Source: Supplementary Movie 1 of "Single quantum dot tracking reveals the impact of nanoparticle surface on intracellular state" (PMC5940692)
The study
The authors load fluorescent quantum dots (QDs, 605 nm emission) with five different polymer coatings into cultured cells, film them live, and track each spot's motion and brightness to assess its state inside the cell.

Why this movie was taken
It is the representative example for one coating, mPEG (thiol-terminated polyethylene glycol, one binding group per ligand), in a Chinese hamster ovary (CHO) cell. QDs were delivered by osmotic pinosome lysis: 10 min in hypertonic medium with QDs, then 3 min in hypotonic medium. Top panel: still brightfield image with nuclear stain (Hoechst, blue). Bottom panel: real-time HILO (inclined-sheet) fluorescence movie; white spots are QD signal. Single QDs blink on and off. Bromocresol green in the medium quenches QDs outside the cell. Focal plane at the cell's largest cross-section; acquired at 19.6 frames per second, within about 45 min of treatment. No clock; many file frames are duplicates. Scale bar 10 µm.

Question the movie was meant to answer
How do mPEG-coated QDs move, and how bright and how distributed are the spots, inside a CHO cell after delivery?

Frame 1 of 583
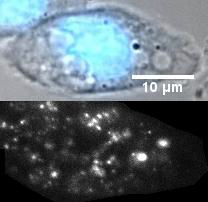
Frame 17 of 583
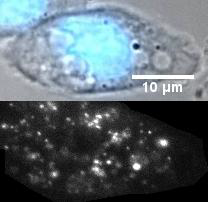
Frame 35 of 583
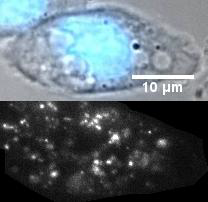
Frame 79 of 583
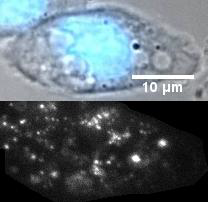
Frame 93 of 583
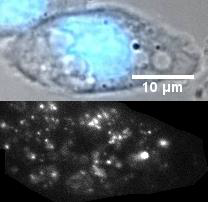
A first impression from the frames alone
A vacuole holds fast-diffusing QD aggregates that never escape in the clip. Seen: one or more intense bodies turn up at different places inside a patch about 3 µm wide (frames 1, 17, 79, 93, 101, 250, 313, 435, 481, 497, 549). They alternate with discs and haze (frames 117, 200, 333, 366), and none is seen outside the patch. The patch lies over a vacuole in the brightfield still. My earlier tracking gave steps near 0.65 µm per 51 ms and a mean squared displacement that levels off, so the motion is fast but walled in. Inference: delivery left at least one large pinosome or swollen endosome unlysed or resealed, with a watery lumen. A tracker could score these bodies as mobile intracellular QDs although they are not cytosolic.

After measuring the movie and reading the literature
Quantum-dot particles rattle inside a closed vacuole
In one cell loaded with quantum dots, bright particles move fast and almost freely inside one round compartment about 3.3 micrometres wide, and no bright one is seen leaving it in 583 frames, so fast motion alone does not show that cargo reached the cytosol.

Untested first: no membrane, fluid or compartment marker was imaged, and the movie starts after the osmotic steps, so what the compartment is and why it kept its cargo are inference. The finding is one vacuole in one cell; none of five other movies shows a comparable one.

Cells loaded by osmotic pinosome lysis should swallow quantum dots (QDs) into small vesicles and then burst them. In this CHO cell, a sharp-edged fluorescent circle about 3.3 µm wide lies beside the nucleus, over a vacuole in the brightfield still. Bright bodies turn up all over it: 396 bright localisations inside and none in the searchable area outside. Five dim detections beyond 1.8 µm, of 785 at the loosest threshold, mean that escape of dim particles cannot be excluded. Bodies move about 0.7 µm per frame; their mean squared displacement rises and levels at 1.5-2.2 µm². Shuffling the frames removes the short-lag correlation, and stationary spots barely move, so blinking and drift fail. Bodies swell into discs and rings, and some frames hold two or three. Sharp positions fill the interior, unlike a membrane shell. The first reader's observation stands.

The best explanation is free diffusion in a closed, near-watery lumen. A 1.45 µm sphere with D 5-6 µm²/s fits every lag; allowing for identity swaps I take 4-7. In water this means roughly 95-165 nm, against 11-12 nm for one mPEG-QD: clusters, or QD-coated membrane fragments, which I cannot tell apart. The paper's pinosomes are 460 ± 150 nm, so a swollen or fused endosome or lysosome fits better than one unlysed pinosome. Large vacuoles after hypotonic treatment are known (PMC11599563).

The paper reports that mPEG-QDs cluster and escape poorly, but treats trapped QDs as immobile and reads mobility as range beyond a pinosome. Would its tracker be fooled? Only slightly. Its ten-frame minimum and error filter remove most of these bodies: in my linker 0-8 disc tracks pass, against 93-226 elsewhere. The true u-track settings and raw data were unavailable.

So the motion is real and its physics well supported, but ordinary in kind: Brownian motion in a fluid vacuole. What remains new is a tracked example with this delivery method, and a caution that fast, micrometre-range motion does not by itself prove cytosolic delivery. A membrane label with fluid-phase dextran would identify the compartment; filming through a second hypotonic pulse would test release.

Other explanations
1. QDs stuck to intraluminal vesicles or membrane debris, rather than QD-QD aggregates (about 0.35 within the main explanation). For: mPEG-QDs adsorb to membranes and the size range fits. Against: nothing decisive. Not separable here.
2. Blinking of fixed emitters (below 0.03). Against: lag-1 MSD well below shuffled; discs and rings show z motion.
3. Diffusion on the vacuole membrane (about 0.05). Against: sharp spots fill centre and rim. For: depth of field and focal height are not known, which weakens this test; the outer ring is occupied less than a lumen predicts, which also goes against a shell.
4. Drift, focus jitter or compression (below 0.02). Against: stationary controls; the effect is local.
5. Cytosolic pocket without a membrane (about 0.04). Against: sharp circle over a brightfield vacuole; D above the paper's cell means of 0.02-0.2 µm²/s and its FCS mean of 0.84 µm²/s in HeLa. These D values use different time scales, so the comparison is rough.
6. Open to the medium (about 0.05). Against: quencher argument. Not tested directly.
7. Slow escape of dim particles while bright ones stay: not excluded (5 dim outliers).

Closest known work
PMC5940692 (source, opened): nearest. Same movie; reports endosomal trapping and clustering of mPEG-QDs. Differs: trapped QDs are treated as immobile, pinosomes as about 0.5 µm.
PMC11599563 (opened, keyword passages): hypotonic medium makes large LAMP-1-positive vacuoles in mammalian cells over hours; its Table 3 lists other work with vacuoles at 30 min that take up dextran. Same: micrometre vacuoles after hypotonic treatment. Differs: continuous hypotonicity, no particle tracking.
PMC4973667 (opened, keyword passages): macropinosomes as large fluid-filled vacuoles holding virions; no passage on free motion came back.
PMC7682592 (tried, not in the open collection): known only through PMC11599563.
PMC9323805 (abstract only): fast diffusion of fluorescent molecules inside lysosomes and secretory granules; smaller tracers and organelles.
PMC9203271, PMC8261248 (abstracts only): ion and water control of pinosome volume.
Left as new: tracked, confined, fast motion of QD particles in one vacuole after osmotic pinosome lysis. Brownian motion in fluid vacuoles is general knowledge; seven searches returned no direct QD counterpart, which is limited evidence of absence.

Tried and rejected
First MSD run reached a neighbouring cluster and was inflated; redone with a tighter mask. Radius 1.65 µm simulation overshot the plateau; replaced by 1.45 µm. Duplicate frames: none. Light spill from the main disc as the source of the right-hand vacuole's signal: rejected, correlation 0.08. Movie 3 candidate: not comparable. Movie 4's big blobs stay in place. QDs per body not estimated because the display saturates.

